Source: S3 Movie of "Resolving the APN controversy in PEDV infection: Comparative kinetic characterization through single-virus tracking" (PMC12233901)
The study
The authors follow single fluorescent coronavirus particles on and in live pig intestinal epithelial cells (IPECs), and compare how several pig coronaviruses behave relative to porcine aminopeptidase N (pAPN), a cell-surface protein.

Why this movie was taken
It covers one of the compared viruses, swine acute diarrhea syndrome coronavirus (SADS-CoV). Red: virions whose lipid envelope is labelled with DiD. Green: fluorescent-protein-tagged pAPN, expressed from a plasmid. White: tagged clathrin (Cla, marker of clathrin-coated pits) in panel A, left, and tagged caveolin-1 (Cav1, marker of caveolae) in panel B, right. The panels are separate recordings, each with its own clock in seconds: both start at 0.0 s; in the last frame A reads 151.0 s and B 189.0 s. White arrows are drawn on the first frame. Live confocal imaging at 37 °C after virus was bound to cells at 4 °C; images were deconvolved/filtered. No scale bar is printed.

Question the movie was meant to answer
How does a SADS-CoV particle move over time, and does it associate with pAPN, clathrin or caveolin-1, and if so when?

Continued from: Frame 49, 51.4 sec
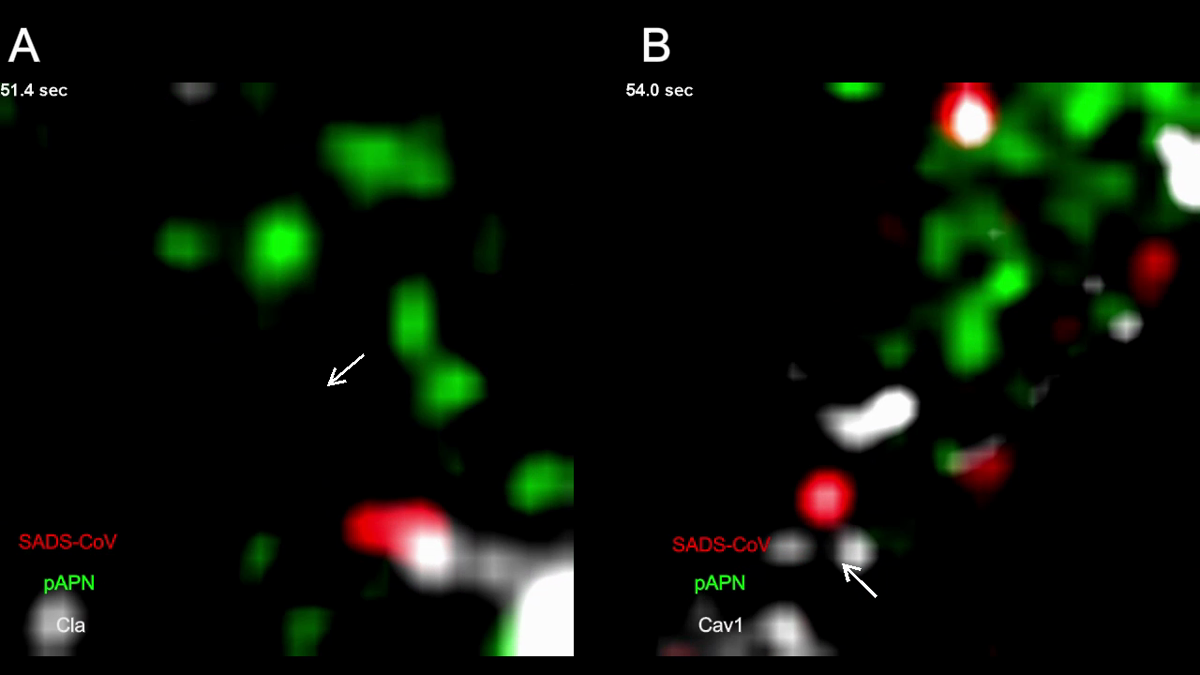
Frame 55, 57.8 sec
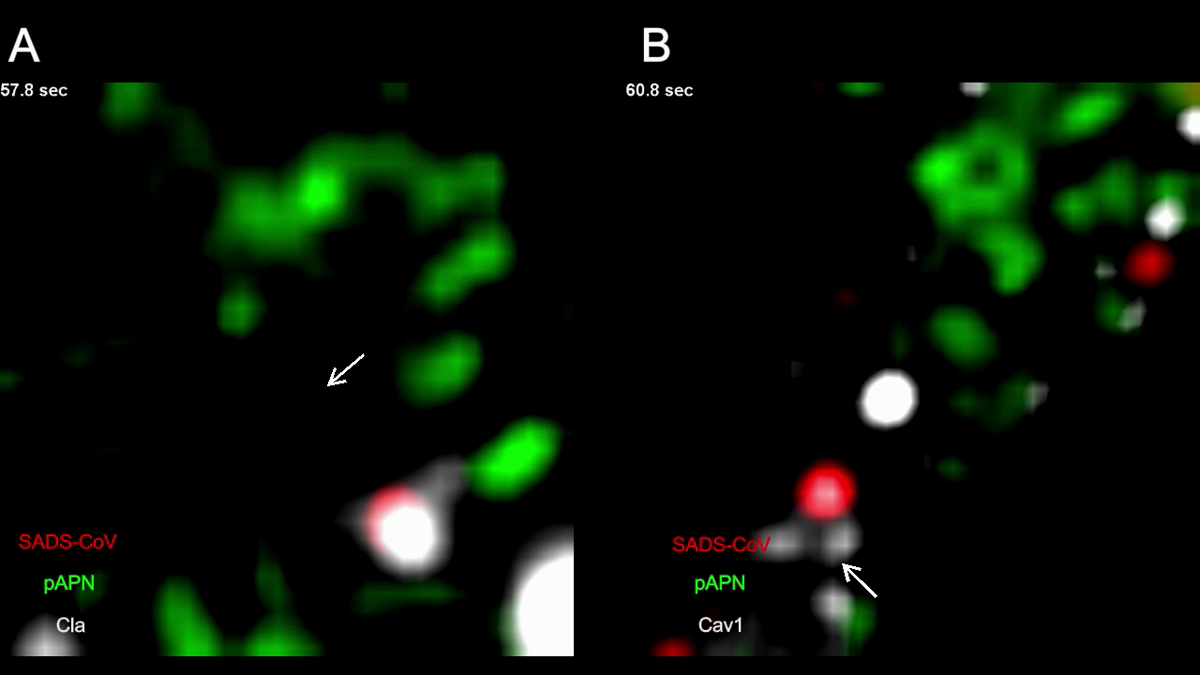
The clathrin coat re-forms over the SADS-CoV virion, so the shrinkage at 51.4 s was not lasting uncoating, nor docking. By 54.6 s the bridge to the large mass is gone and clathrin has enlarged over the particle. By 57.8 s the coat has slid further across, leaving a short DiD crescent. Fresh coat assembly would explain this, as would clathrin gained from the broken bridge or a focus change. The outer lobe is no longer distinct, which leaves the two-virion reading unproven. pAPN meets a clathrin extension on the far side, not the DiD.

In the caveolin recording, the virion near the arrow stays put with weak central Cav1, while Cav1 pieces regather against its lower edge. The larger Cav1 structure rounds up and draws away, so it was a passing neighbour. A DiD spot briefly overlaps both pAPN and Cav1 at 57.4 s, then disappears while those two remain. The other virion-sized DiD particle leaves the field by 60.8 s, its Cav1 shifting to one side as pAPN overlap returns, after about half a minute in which it kept Cav1 while pAPN came and went.

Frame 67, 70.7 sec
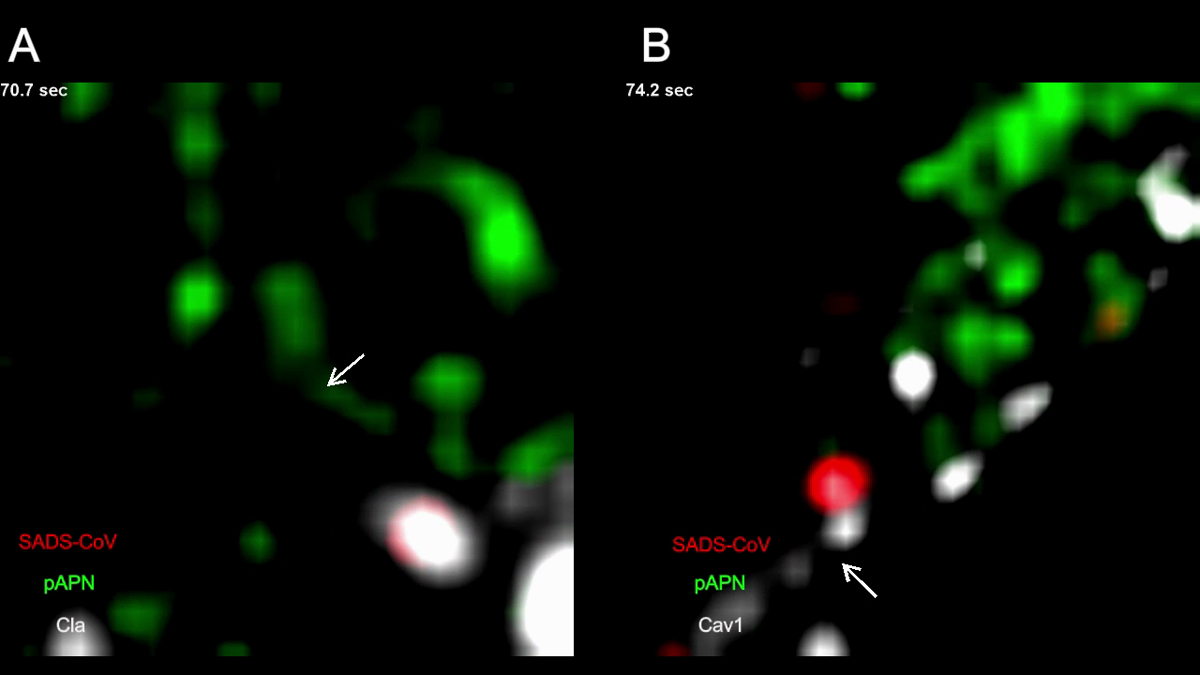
The clathrin coat now encloses the SADS-CoV virion more completely. By 61.0 s its extension toward pAPN has become a separate clathrin spot. From 64.2 s clathrin appears outside the exposed DiD crescent too, and by 70.7 s only a weak DiD band shows within an elongated coat that has shifted slightly toward the large clathrin mass. This suits a virion deep in a pit or coated vesicle, though saturated clathrin signal can mask DiD and focus change could contribute. Seventy seconds of association is long but plausible for a pit with bulky cargo; scission remains unseen. pAPN still does not join the pair.

In the caveolin recording, the virion near the arrow barely moves while the Cav1 pieces at its lower edge separate, rejoin and separate again, leaving one brighter piece attached. Another DiD spot, farther up, nearly vanishes at 64.1 s, reappears touching Cav1, then dims over pAPN at 74.2 s as Cav1 separates. If it is the same particle, it has briefly exchanged neighbours; this could still be chance overlap within shifting pAPN membranes.

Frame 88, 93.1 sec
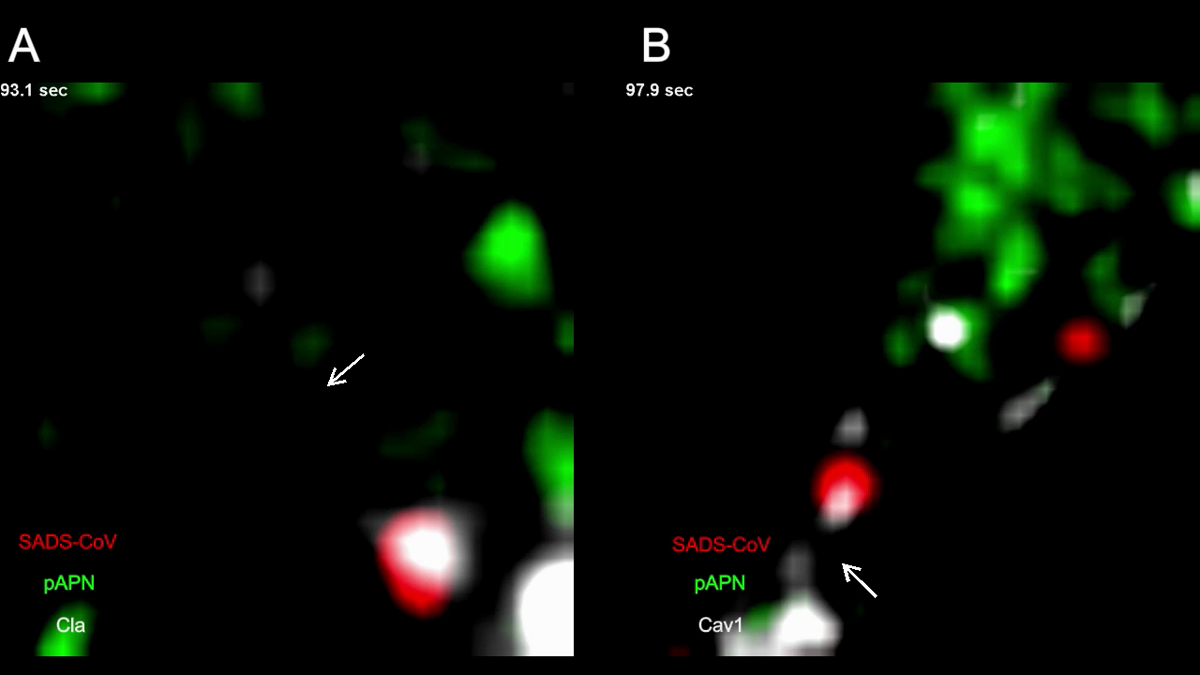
The SADS-CoV virion in the clathrin recording re-emerges from its coat, so the near-complete enclosure at 70.7 s was not a final stage. The DiD rim widens from 80.3 s, and by 89.9 s virion and clathrin sit side by side, with the coat against the large clathrin mass. By 93.1 s clathrin again covers the centre, leaving DiD along one side and the lower edge. Partial coat loss, rotation of the assembly or focus change could each explain this; scission and full uncoating remain unseen. Nearby pAPN fades, but pAPN across this field has fallen to about half its earlier level, probably through bleaching or loss of focus, so its absence beside the pair is weak evidence from here on.

In the caveolin recording, the virion near the arrow stays almost fixed as Cav1 moves from its lower edge to its side, lies centrally at 94.5 s, then slips partly off again, so central overlap is reversible. The upper DiD spot repeatedly touches pAPN for about 20 s, longer than I implied, but by 97.9 s is brighter and free of both markers. Cav1 also sits within virus-free pAPN, so their overlap needs no virion.

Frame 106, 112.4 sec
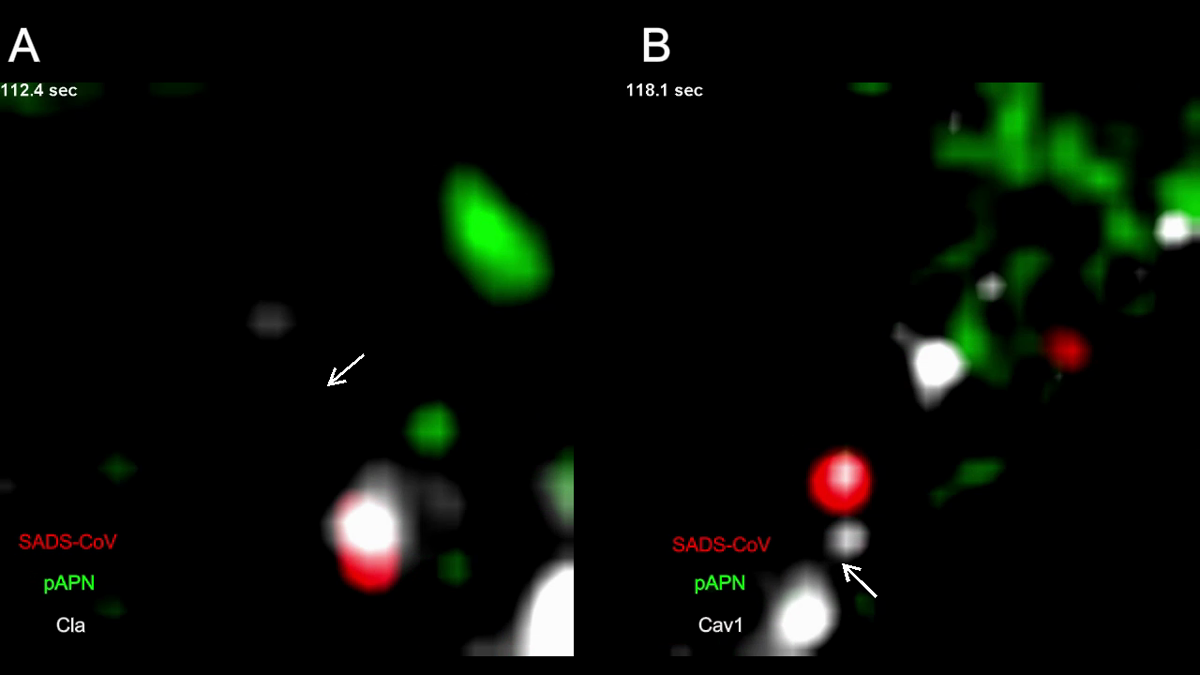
The SADS-CoV virion and its clathrin stay linked through a reversal, the strongest evidence yet that they are physically joined. They move toward the large clathrin mass from 96.4 s, press against it and bridge to it at 102.8-106.0 s. The coat then pulls away first: by 109.2 s it has carried part of the DiD off by more than a virion's width while a DiD lobe trails behind, and by 112.4 s the lobe has caught up as the whole assembly continues away. A trailing, tethered second particle would behave this way, as would one virion in a flexible attachment. A clathrin extension left behind on the approach splits off and fades. Contact with the mass again ends without merger. Clathrin has now persisted for almost two minutes, about twice the 57 ± 28 s measured for coats on entering PEDV particles (PMC8092227), so a long-lived pit on moving membrane or an endosomal clathrin patch seems more likely than a free coated vesicle. A pAPN spot touches the pair at 109.2 s but is separate by 112.4 s.

In the caveolin recording, the nearly stationary virion becomes centred under bright Cav1 by 104.6 s, then loses most of it by 108.0 s. Weak central Cav1 remains, and a separate spot brightens below: repeated exchange or focus change, not progressive enclosure. The upper DiD spot dims, briefly meets Cav1 at 111.4-114.8 s, then separates, so that contact is transient.

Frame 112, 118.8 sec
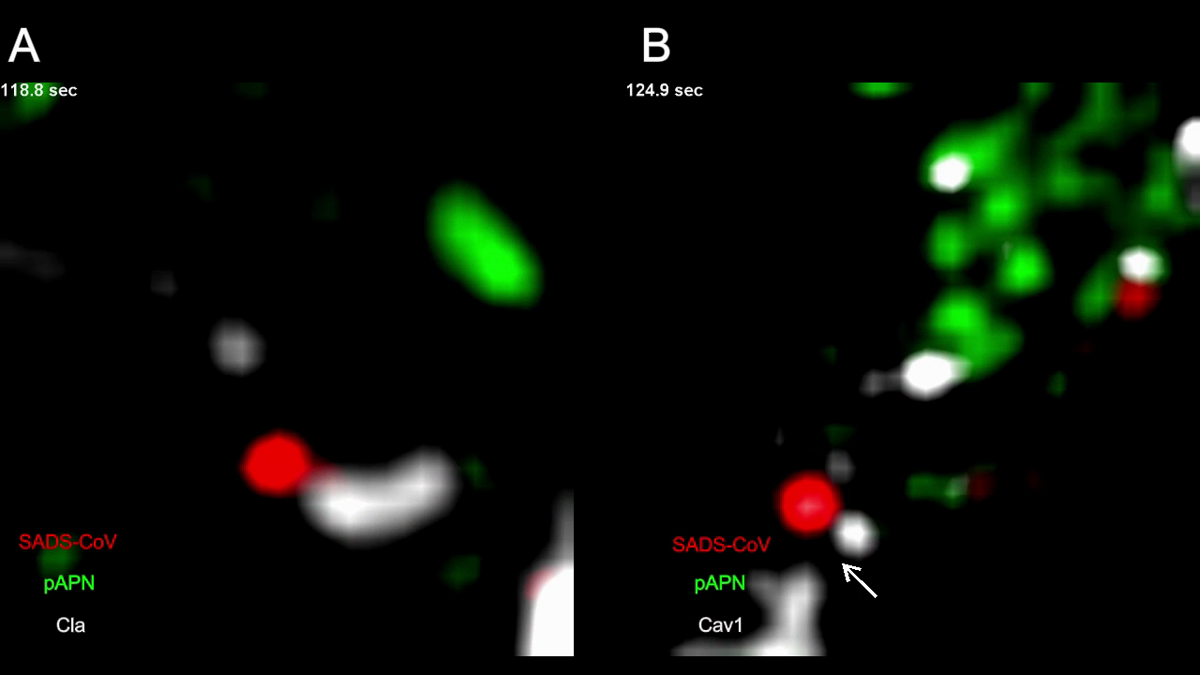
The SADS-CoV virion in the clathrin recording is leaving its coat, the clearest separation so far after nearly two minutes together. By 115.6 s the virion has jumped away from the large clathrin mass while most of the clathrin lags behind and elongates. By 118.8 s only a faint DiD extension touches the end of a curved clathrin structure. A virion slipping out of a pit, or a vesicle shedding or parting from clathrin, would fit, but clathrin persists rather than dispersing, so simple uncoating explains this poorly. The extension could be a membrane tether or motion during capture, and earlier separations reversed. pAPN touches only the clathrin's far end.

In the caveolin recording, the formerly stationary virion shifts by 124.9 s, keeping only a trace of central Cav1 while the separate Cav1 spot brightens beside it. The upper DiD spot, if the same particle, moves to meet an approaching Cav1 structure by 121.5 s. Both then shift slightly, with pAPN alongside, a renewed contact still too brief to call stable.

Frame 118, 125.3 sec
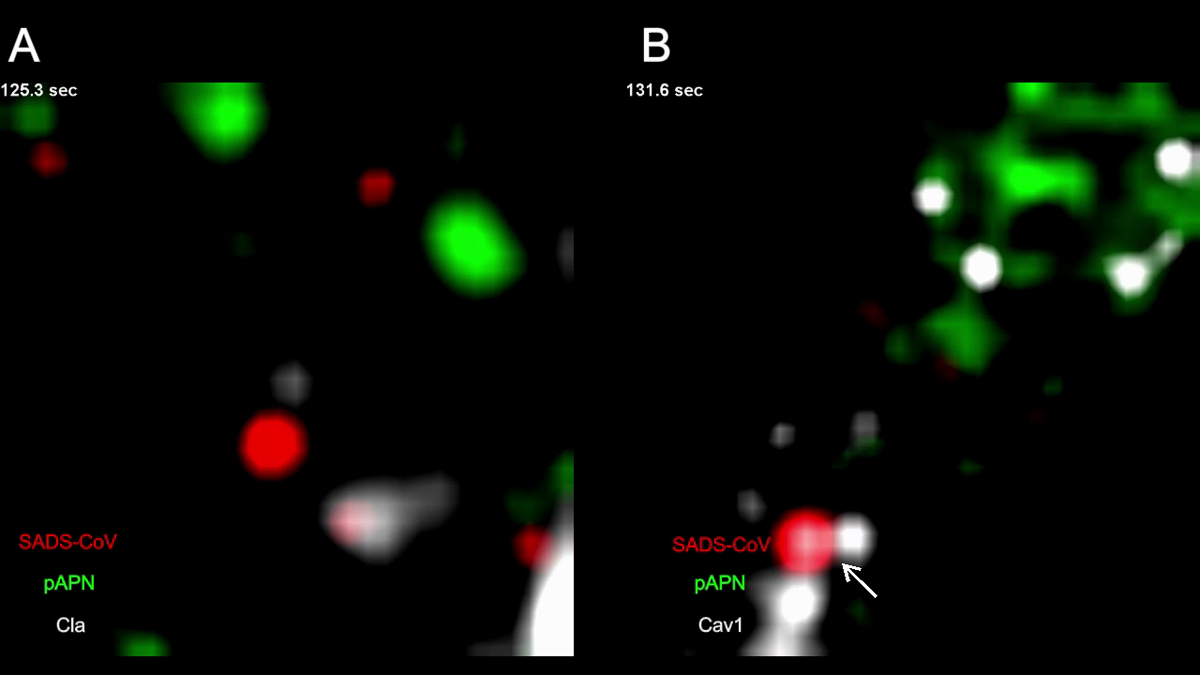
The SADS-CoV virion in the clathrin recording has now come free of its main coat: by 122.1 s it is round with a clear gap, and it stays apart at 125.3 s. The abandoned clathrin loses about 70% of its signal as the virion parts from it and is back to just under half by 125.3 s, while the large clathrin mass keeps its brightness. Partial disassembly would explain this, though a small structure drifting through focus would too. A weak DiD spot remains in it, so the extension at 118.8 s was probably a separate, dimmer labelled object, not a tether. Another weak DiD spot sits against the large clathrin mass, and more appear elsewhere at 125.3 s, so dim labelled objects are common here; that favours a second particle, though membrane shed from the virion is possible. A small, fading clathrin spot now touches the bright virion, too briefly to call a new coat. pAPN joins neither.

In the caveolin recording, the virion moves down beside the separate Cav1 spot by 131.6 s, regains Cav1 overlap on that side and meets the larger Cav1 structure below, probably re-engaging mobile Cav1 carriers. The upper DiD spot disappears by 128.2 s while its Cav1 and pAPN neighbours persist, so that contact was transient or left focus.

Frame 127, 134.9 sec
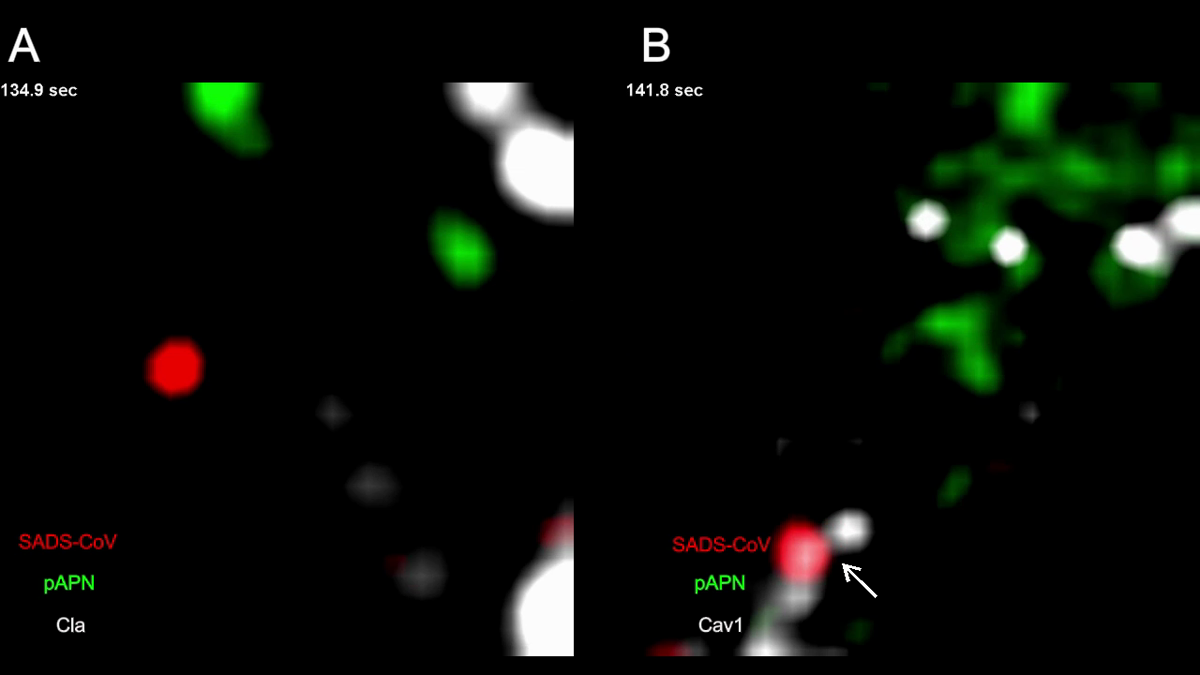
The SADS-CoV virion in the clathrin recording is now moving without a detectable coat. It edges back toward its abandoned clathrin by 128.5 s, then takes two successively longer steps away, the second more than one and a half virion widths, ending bright, round and free of both clathrin and pAPN. An uncoated vesicle hauled along the cytoskeleton would fit, but a virion loose on the surface could also move this way. The small clathrin spot separates by 128.5 s and is then lost, so it was no new coat. The abandoned clathrin dims further and by 134.9 s is only faint spots with a few percent of its signal before separation, while the large mass stays bright; this strengthens disassembly, with focus loss still possible. Its weaker DiD spot vanishes, reappears brighter at 131.7 s, then nearly disappears. pAPN approaches an incoming clathrin structure without any virion there.

In the caveolin recording, the virion holds its position while Cav1 persists over it. The lower Cav1 structure detaches at 135.0 s as the side spot bridges to the virion, with slight pAPN overlap; by 141.8 s the lower link has re-formed. These exchanging contacts fit mobile Cav1 carriers around a held virion, not progressive enclosure.

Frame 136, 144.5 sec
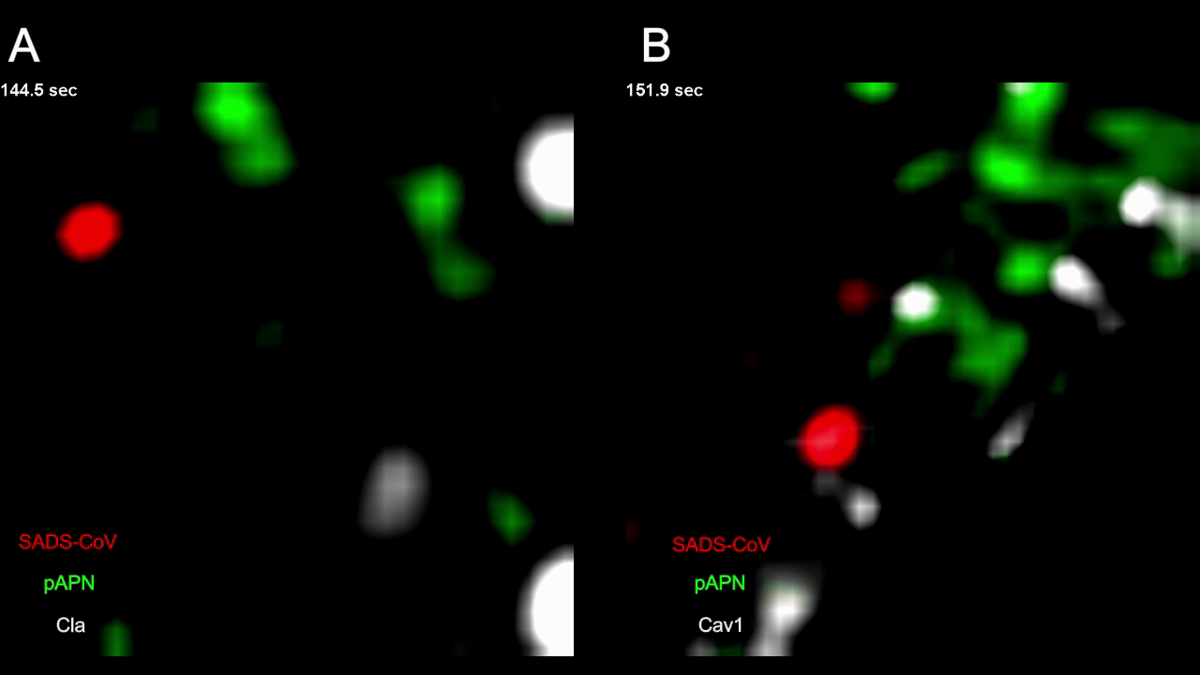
The SADS-CoV virion in the clathrin recording is now making a sustained run. Since 128.5 s it has covered about five virion widths along an almost straight path, speeding up again between 141.3 and 144.5 s, and it touches neither clathrin nor pAPN. Such persistence fits an uncoated vesicle pulled by cytoskeletal motors better than random drift; in PEDV tracking, slow restricted motion with clathrin followed by fast directed motion after its loss was the signature of entry (PMC8092227). Directed movement on the surface remains possible. Clathrin near the abandoned site regains some signal, as two lobes by 141.3 s and then one smaller oval without visible DiD, but never more than about 40% of its level before separation. Regrouping, return to focus or new clathrin at the site could explain that; it does not undo the loss.

In the caveolin recording, the held virion also begins to travel. By 148.5 s it has left the lower Cav1 structure, and by 151.9 s it has moved toward the pAPN-rich region without touching it, retaining only faint central Cav1. The side Cav1 spot detaches, then shifts after it and is joined by a weak link. The virion has probably been freed from one restraint, but Cav1 release is incomplete.

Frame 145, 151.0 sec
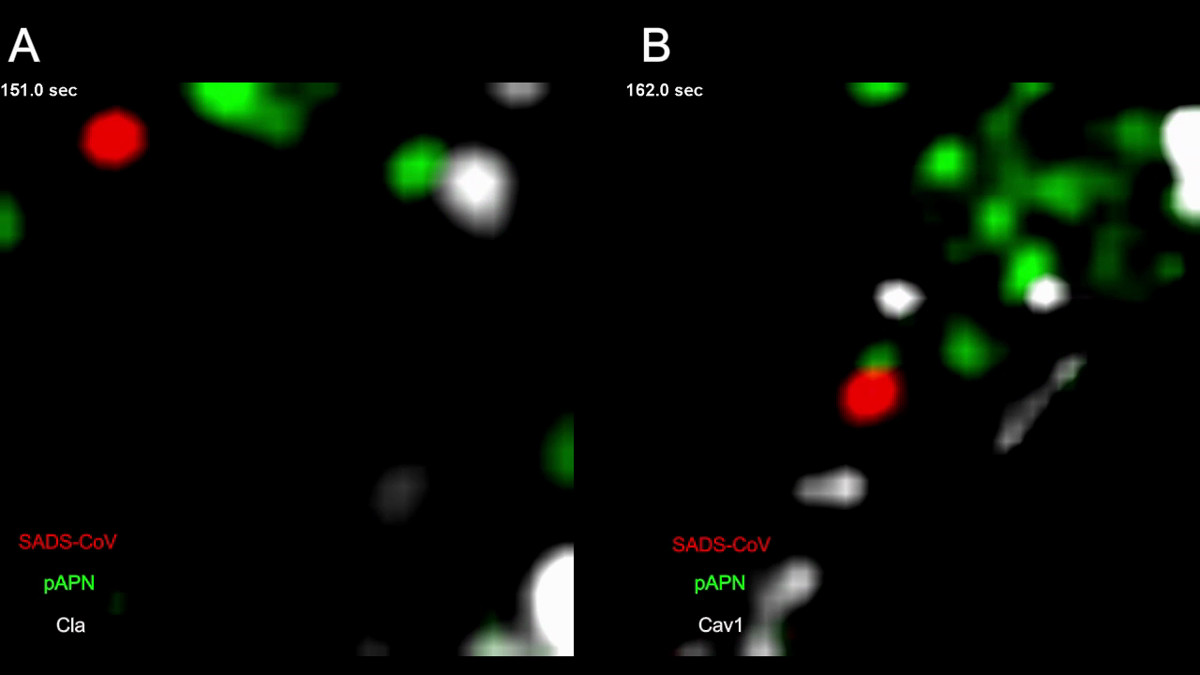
The SADS-CoV virion in the clathrin recording ends its run free of detectable clathrin and pAPN. It takes another long step by 147.8 s, then turns and makes only a short one by 151.0 s, where this recording stops. Run-then-slow motion fits a vesicle pausing on the cytoskeleton, though a surface particle being caught again would look similar. The abandoned clathrin dims without visible DiD. Another clathrin structure overlaps pAPN, then abuts it, with no virion there, so clathrin-pAPN contact does not need virus.

In the caveolin recording, the virion now breaks from Cav1. The weak link to the side Cav1 spot is gone by 155.2 s, the virion slips back slightly by 158.6 s with a trace of Cav1, then steps away by 162.0 s without detectable Cav1, leaving the side spot behind. That step brings it against a small pAPN patch already waiting there, with slight overlap. The virion met pAPN rather than travelling with it, so this is probably an encounter; shared movement is needed to show binding.

